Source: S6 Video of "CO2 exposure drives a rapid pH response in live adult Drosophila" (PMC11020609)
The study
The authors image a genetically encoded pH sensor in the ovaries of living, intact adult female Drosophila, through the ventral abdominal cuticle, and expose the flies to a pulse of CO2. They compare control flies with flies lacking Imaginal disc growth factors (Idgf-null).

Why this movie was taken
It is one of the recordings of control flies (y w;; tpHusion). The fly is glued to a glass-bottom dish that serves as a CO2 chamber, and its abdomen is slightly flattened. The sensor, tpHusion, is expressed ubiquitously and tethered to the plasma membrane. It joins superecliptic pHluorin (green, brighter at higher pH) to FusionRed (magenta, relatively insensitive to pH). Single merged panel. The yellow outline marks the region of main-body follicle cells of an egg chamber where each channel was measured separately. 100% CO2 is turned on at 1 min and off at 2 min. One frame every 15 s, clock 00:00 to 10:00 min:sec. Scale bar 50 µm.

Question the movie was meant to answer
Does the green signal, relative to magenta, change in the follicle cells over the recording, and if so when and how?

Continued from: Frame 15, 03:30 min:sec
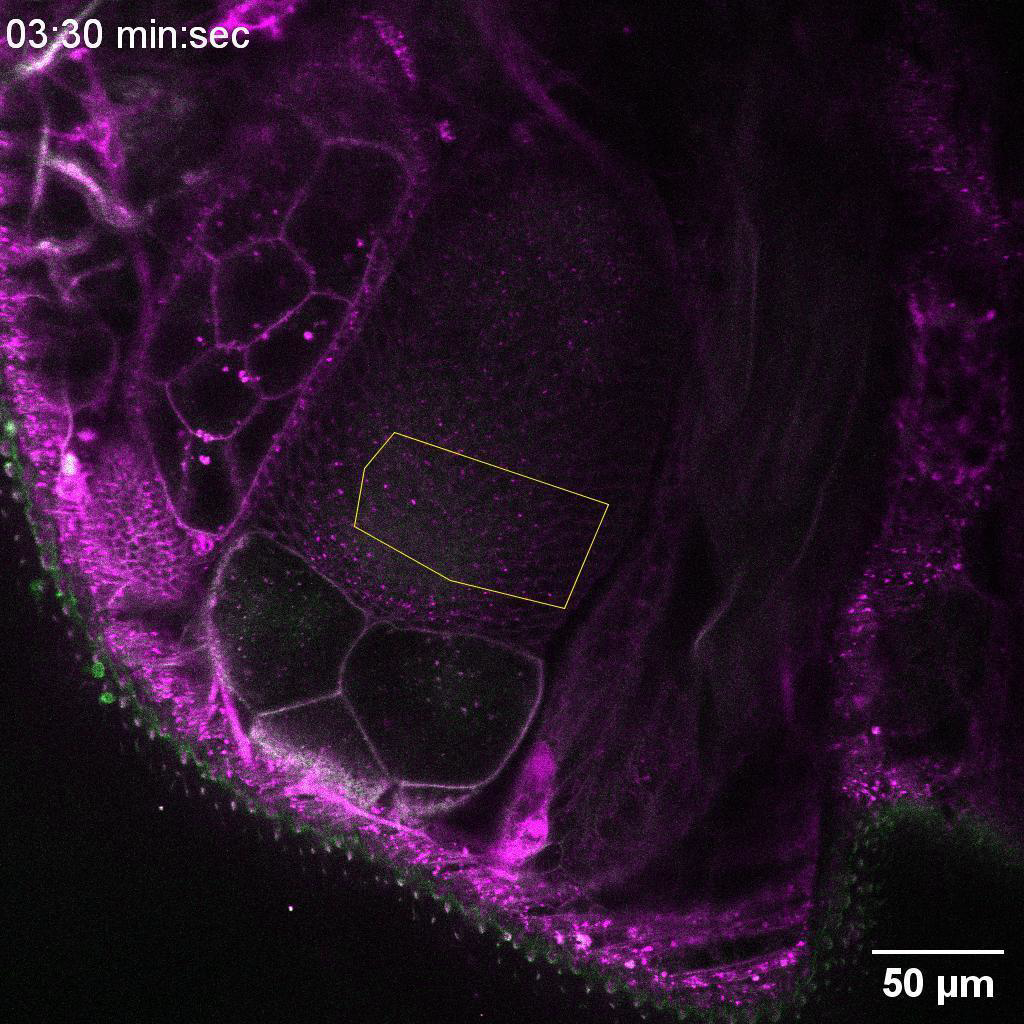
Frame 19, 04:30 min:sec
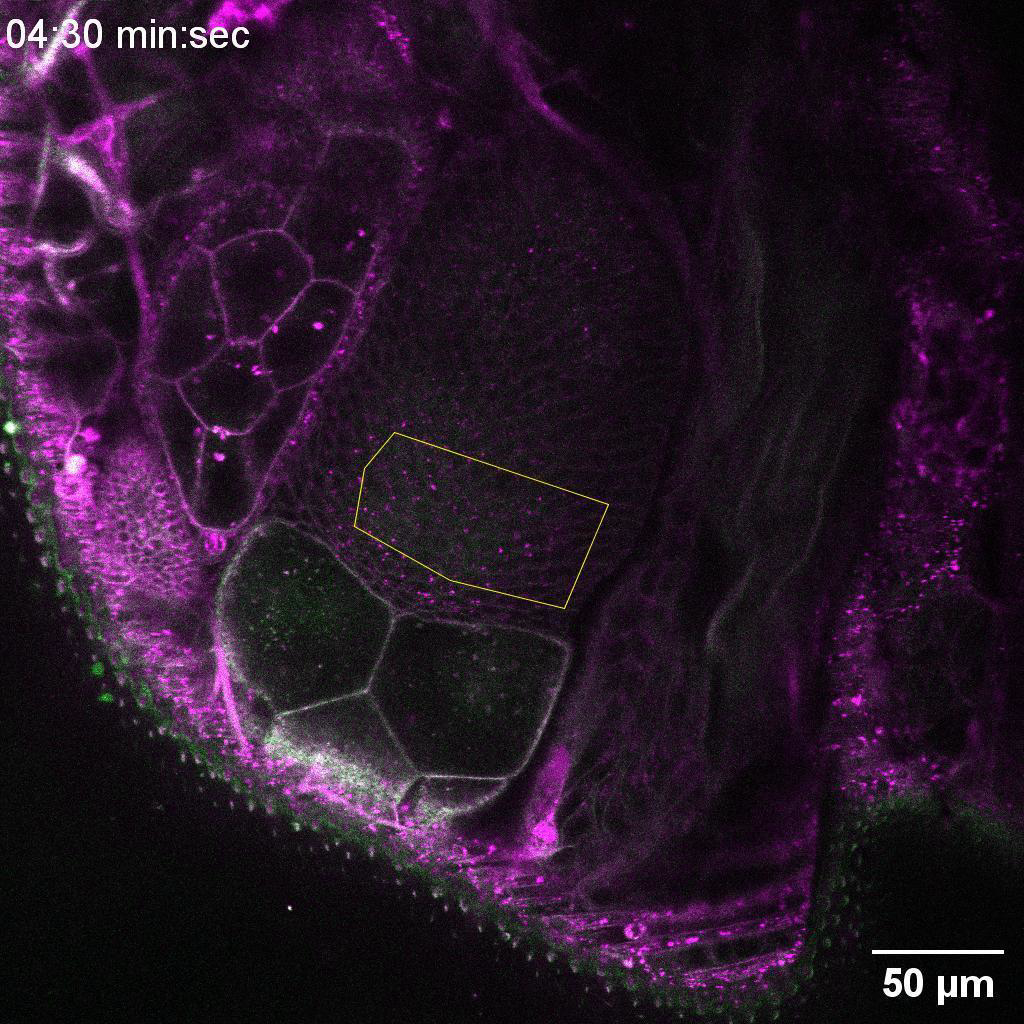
Acid unloading continues in germline and epithelium together, and both are now about three quarters of the way back. The outlined chamber's large nurse-cell membranes reach near balance, clearest on the surface facing the body wall. The neighbouring nurse-cell membranes have become visibly paler after a steady climb, while the bright puncta inside those cells stay FusionRed-dominated. That contrast fits a cytosol recovering its pH around compartments that remain acidic, and argues against a general gain in pHluorin-channel detection.

The follicle cells follow the same course: away from the haze their pHluorin-to-FusionRed ratio is about 70% of rest, and inside the outline a little higher, where haze still adds signal. Follicle borders sharpen around the outline as the epithelium returns to the section, and some look less FusionRed-dominated. The small-celled epithelium of the probable younger chamber beside the body wall also gains pHluorin.

Two and a half minutes after the gas went off, the climb remains gradual, probably set by residual CO2 clearance plus acid extrusion; the merge cannot separate the two. The nurse cells keep drifting away from the body wall.

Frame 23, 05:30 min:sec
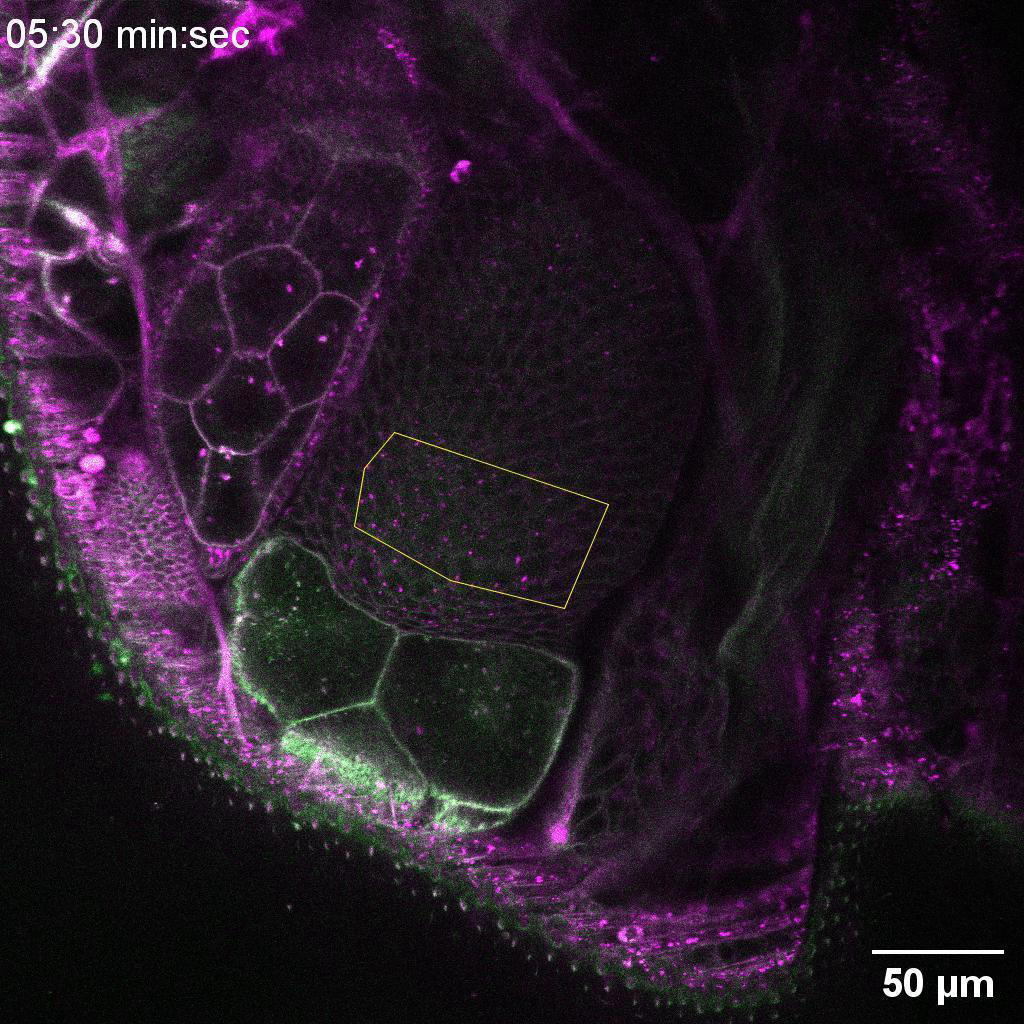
Acid unloading brings most tissues close to their resting balance. The outlined chamber's large nurse cells climb smoothly from about balanced to a distinct pHluorin excess, including at the crisp internal borders, and regain nearly their pre-CO2 ratio. The neighbouring nurse cells also reach their resting ratio, although that ratio is low, so they keep a FusionRed bias and FusionRed-dominated puncta. The outlined follicle cells recover to about 90% of rest. CO2 loss and acid extrusion probably both contribute.

The follicle mosaic becomes visible over more of the epithelium, with nearly balanced borders. Haze and puncta still mix inside the outline and focus contributes, but epithelium away from the haze rises in step, which supports genuine follicle-cell recovery. The young chamber's epithelium beside the body wall is back near its starting ratio too.

The nurse cells' drift away from the body wall stops and partly reverses after 05:00. One large nurse cell's margin buckles by 05:30 where it meets the epithelium, probably because ovarian or abdominal movement presses it.

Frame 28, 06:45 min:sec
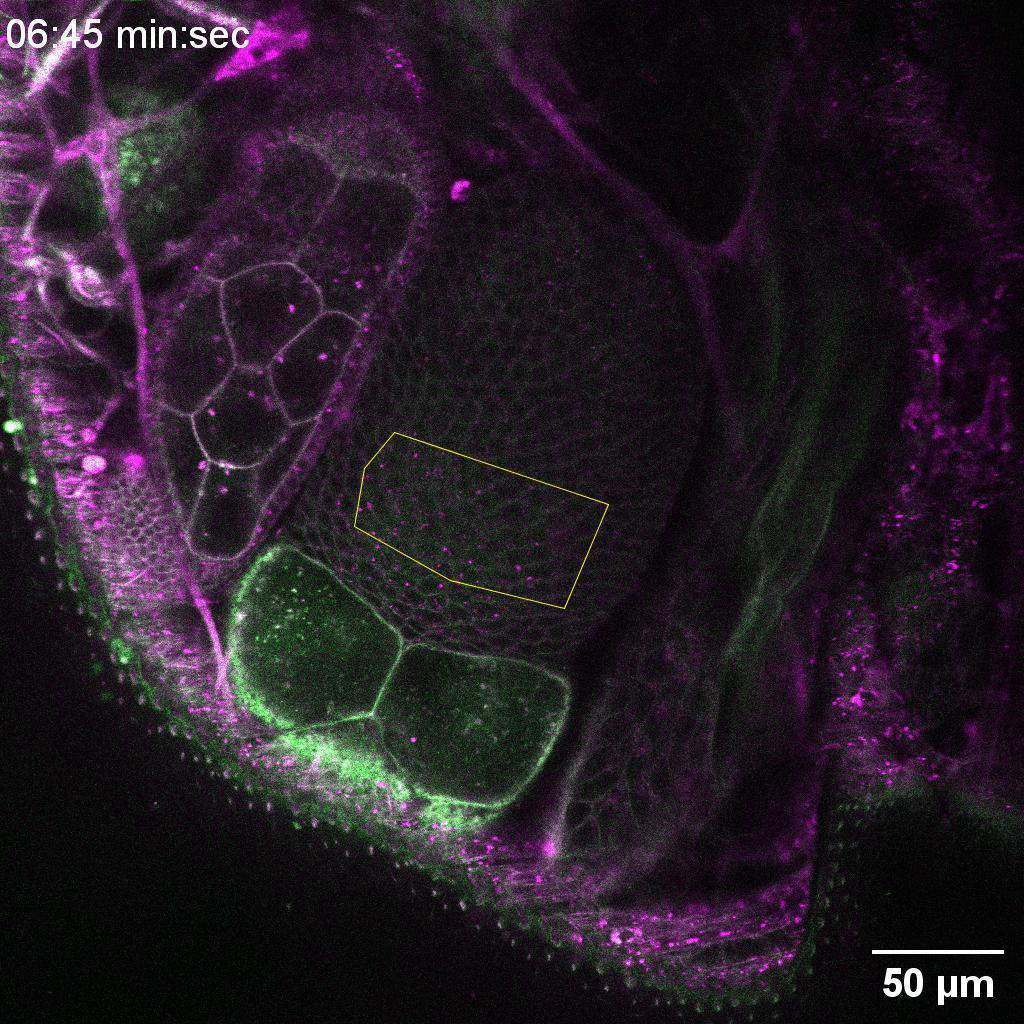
Acid unloading has returned the outlined follicle cells to their starting level. Their pHluorin-to-FusionRed ratio passes its pre-CO2 value at about 06:00 and is roughly 10% above it by 06:45, when the pHluorin signal alone has also come back. As the mosaic comes into view over most of the epithelium, its borders look balanced or faintly pHluorin-rich, both around and partly within the outline, while many puncta remain FusionRed-dominated. This supports cytosolic recovery around acidic compartments. FusionRed has faded by nearly a tenth since the start, probably through bleaching, which accounts for much of the excess.

The chamber's large nurse cells become strongly pHluorin-rich, gradually rather than in one step. Part of the bright band against the body wall comes from the third nurse cell flattening into a face-on surface, but the crisp internal borders shift too. The neighbouring nurse cells and folded tissue beyond the outlined chamber also gain pHluorin, so recovery is widespread. More than four minutes after the gas stopped, CO2 loss is probably well advanced, with acid extrusion perhaps completing the return.

The buckled nurse-cell margin rounds out by 05:45, consistent with relief from transient compression.

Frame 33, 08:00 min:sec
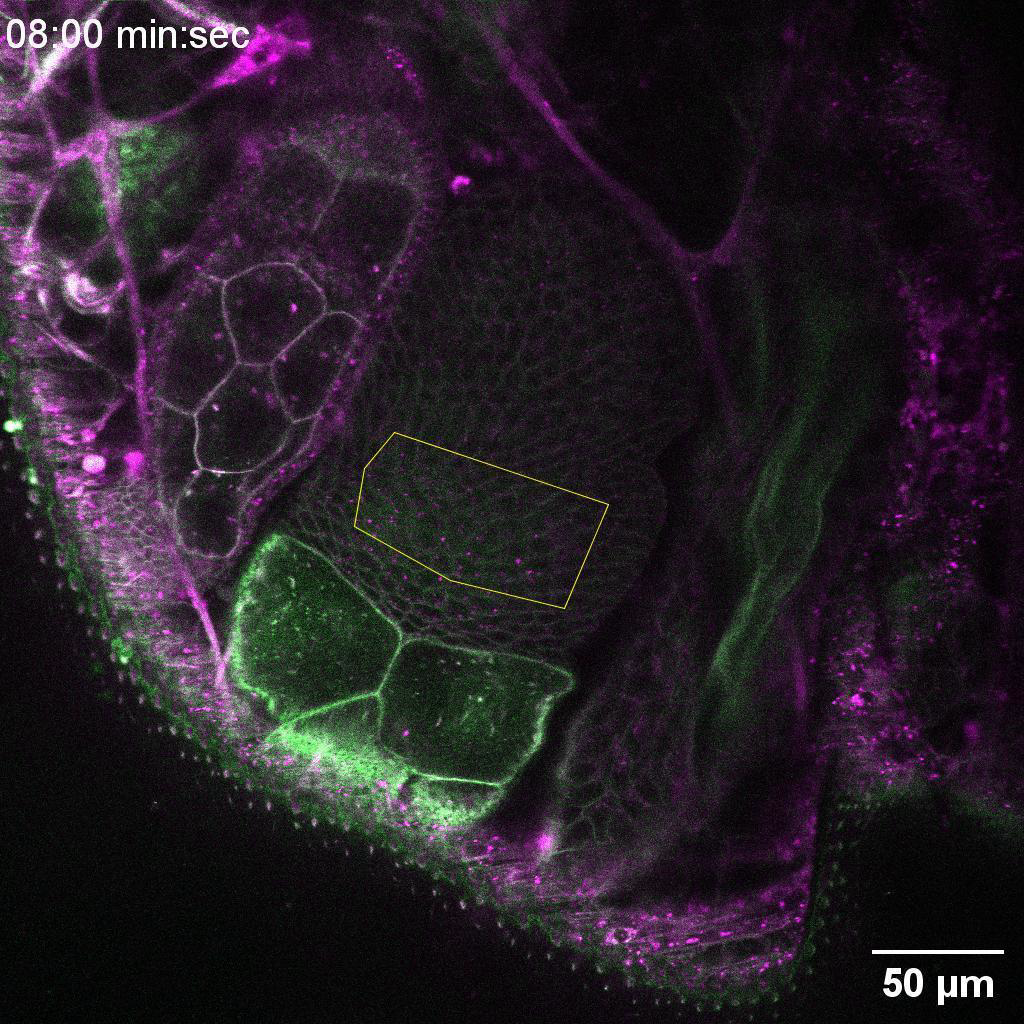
Acid unloading is levelling off. The outlined chamber's large nurse cells deepen their pHluorin excess only slowly, including at the crisp internal borders, and the neighbouring nurse cells approach balance with FusionRed-dominated puncta. The outlined follicle cells still creep upward and now sit above their starting pHluorin-to-FusionRed ratio. Most of this excess since 06:45 comes from a small rise in pHluorin, but FusionRed also keeps fading, so an alkaline overshoot is possible rather than shown. Six minutes after the gas stopped, most of the CO2-derived acid has probably been cleared.

Mechanical activity is now more obvious than pH change. One large nurse cell is dented on its epithelial side at 07:15 and rounds out by 07:30. At 08:00 a second deformation buckles the margins of both large nurse cells, pinches the terminal nurse cell next door and notches the outlined chamber's far edge. This brief, recurring squeezing probably reflects ovarian or body-wall muscle. Ovary and ovariole sheaths contract spontaneously several times a minute when isolated (PMC1526757), and the abdomen was calmer under CO2, so recovery from anaesthesia may contribute. The movement also shifts which follicle cells are measured.

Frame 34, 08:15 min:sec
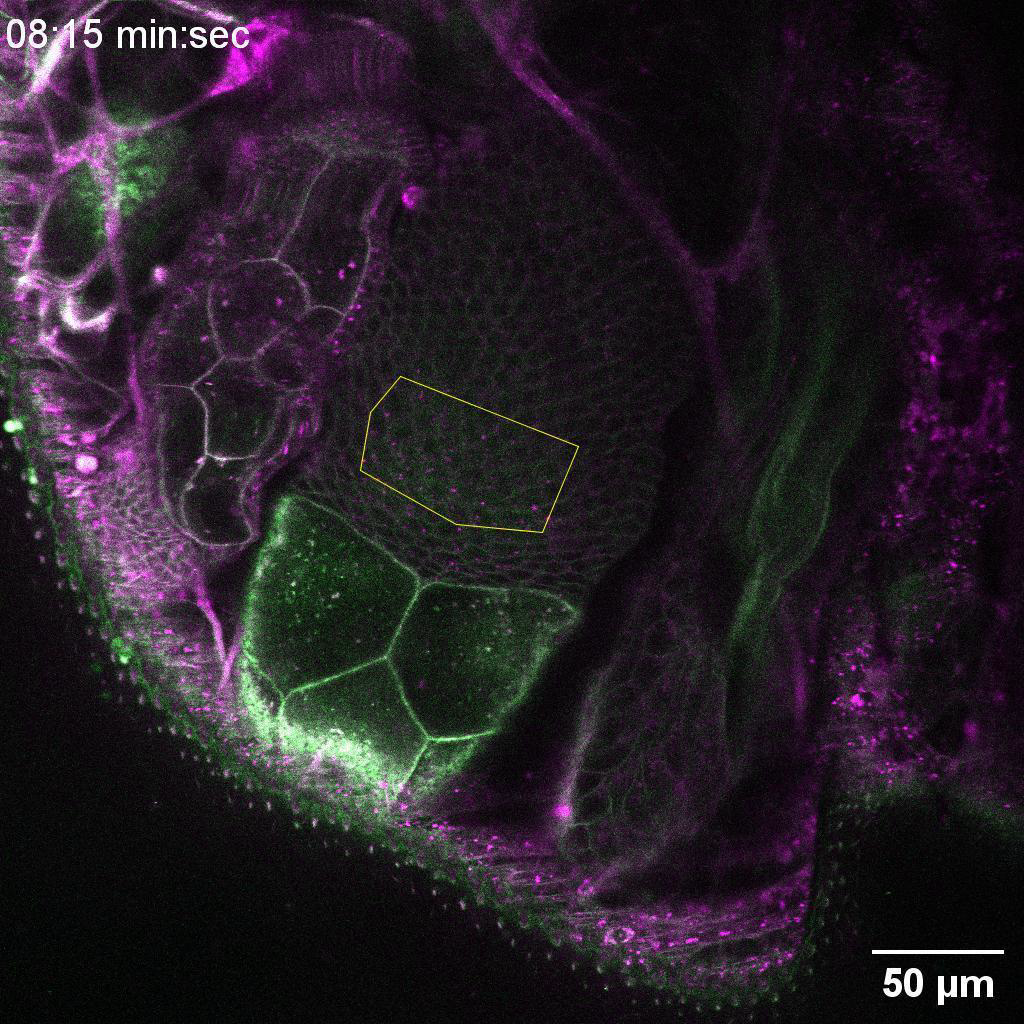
Mechanical activity dominates this interval, while pH holds near its recovered level. The squeeze develops into a larger displacement: the outlined chamber's large nurse cells shift about 22 µm inward from the body wall within one frame, their scalloped margin smooths, and the third nurse cell opens into a broad section with a fourth cell's corner beside it. The whole chamber moves together, epithelium included. The neighbouring egg chamber narrows and its nurse-cell borders bend. Fine parallel striations appear around its far end, possibly contracting ovarian sheath muscle or folded epithelium.

Despite this movement, the large nurse cells' crisp internal membranes keep their pHluorin excess and the neighbouring nurse-cell membranes stay nearly balanced, so neither re-acidifies. Outlined follicle borders remain faint and balanced, with FusionRed-dominated puncta, and their measured ratio changes little.

The measurement outline has moved and shrunk with the epithelium, by about a fifth in area; it has been repositioned to stay on main-body follicle cells, so values before and after come from slightly different cells.

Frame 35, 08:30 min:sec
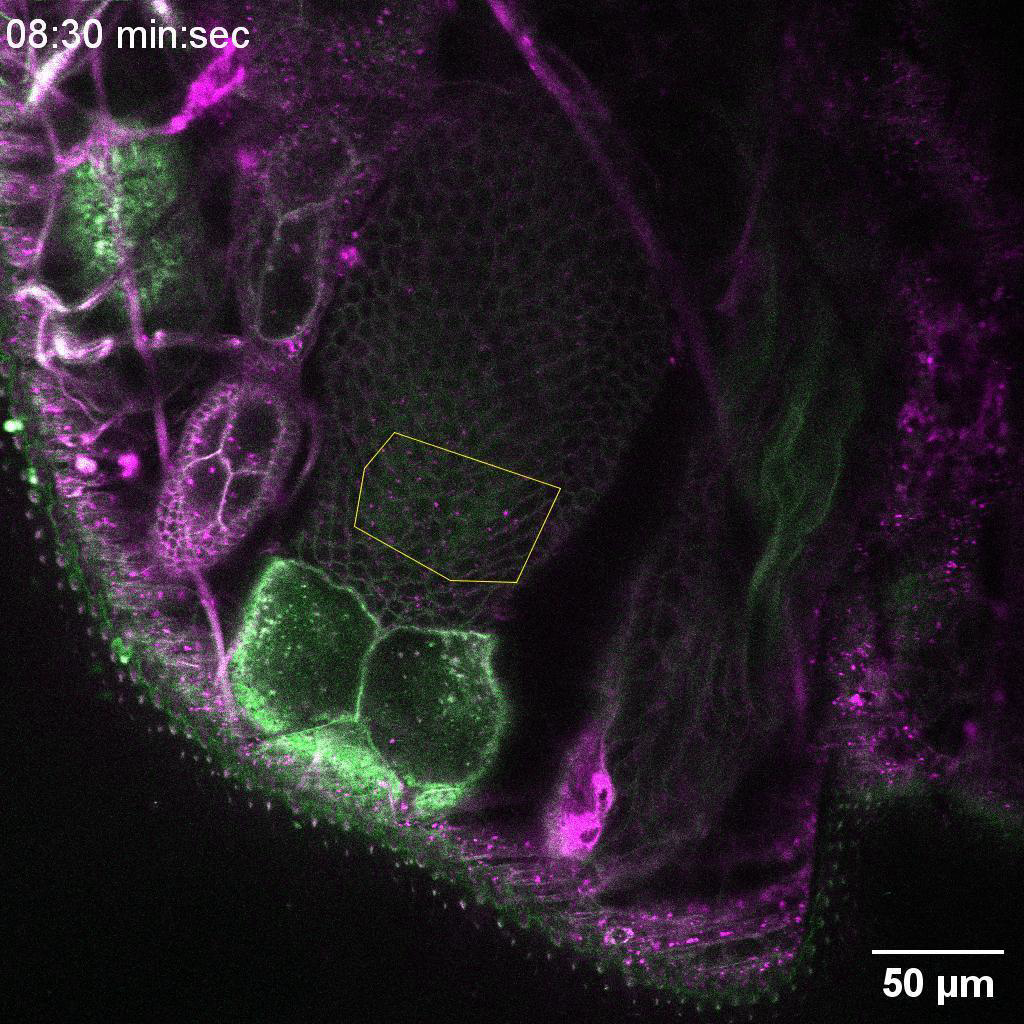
The abdomen's large squeeze relaxes or reverses while pH stays at its recovered level. The outlined chamber's large nurse cells swing about 23 µm back toward the body wall, and the third one flattens against the wall again, although the second cell's free margin is still dented. The outlined epithelium moves with them, and the measurement outline follows.

The neighbouring ovariole slides through the section too: the long nurse-cell cluster gives way to two smaller profiles. The one nearer the body wall is probably a younger egg chamber, with a few nurse cells ringed by small follicle cells. Its FusionRed-rich honeycomb has been grazed beside the body wall for most of the recording, and it lost and regained pHluorin on the same schedule as the other tissues. Its low ratio is therefore its resting condition, perhaps from different sensor expression, sensor turnover or resting pH, and not re-acidification.

The large nurse-cell membranes keep their pHluorin excess. Follicle borders in the outlined chamber look crisper and are balanced to slightly pHluorin-rich, with FusionRed-dominated puncta and residual haze, so there is no sign of renewed acid loading.

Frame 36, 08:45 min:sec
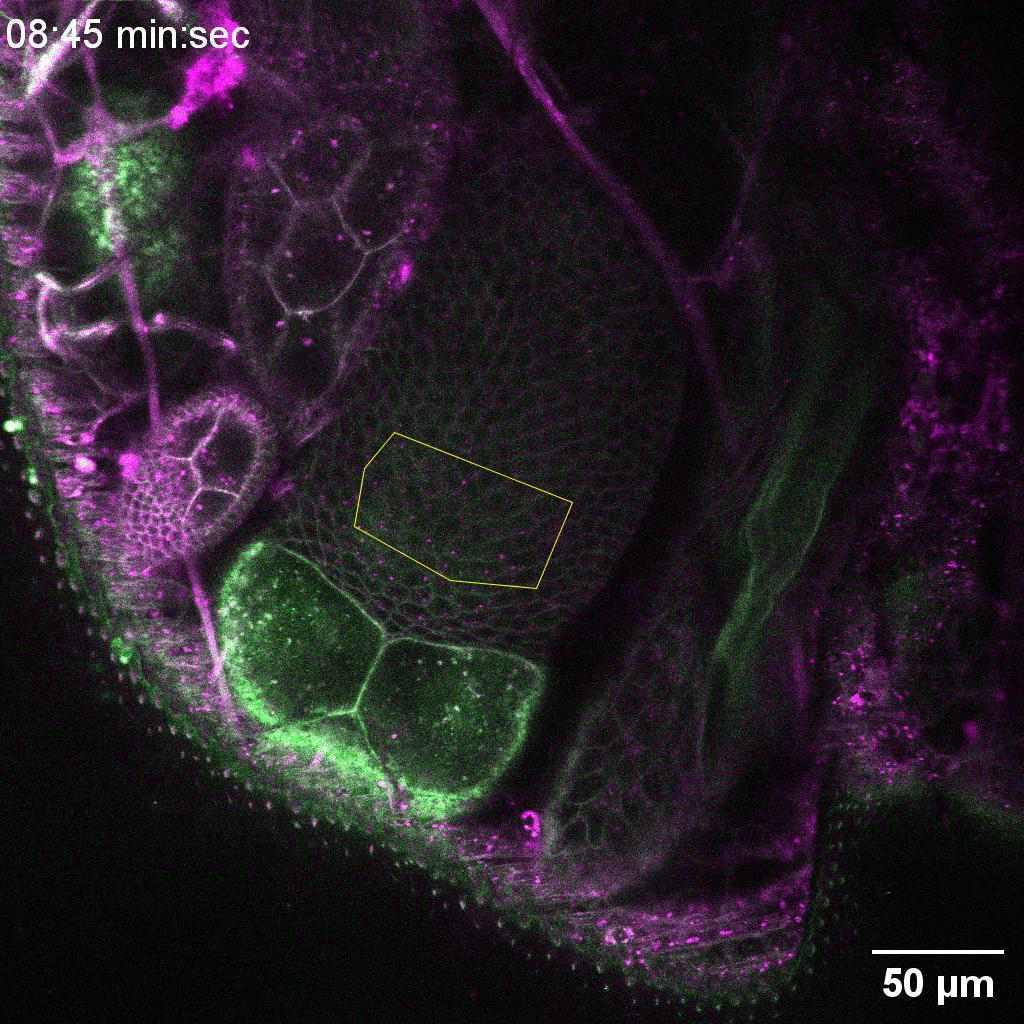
The egg chambers are still settling after the squeeze, while pH holds at its recovered level. The second large nurse cell of the outlined chamber loses the dent in its free margin and spreads away from its neighbour, as expected when compression eases, and the crisp membranes of both cells keep their pHluorin excess.

The younger chamber against the body wall rotates or tilts, so its small follicle cells are now seen face-on at one side. They stay FusionRed-rich while its nurse-cell membranes are paler. Because the two tissues differ within one chamber, and the outlined older follicle cells look balanced, this probably reflects cell type and stage, through sensor expression or resting pH, rather than renewed acid loading. The neighbouring chamber beyond it broadens again into large, nearly balanced nurse-cell outlines.

In the outlined chamber, the haze thins as more epithelium enters the section. Follicle borders remain faint and balanced, with FusionRed-dominated puncta, so a slightly less pHluorin-rich interior here should not be read as acidification.

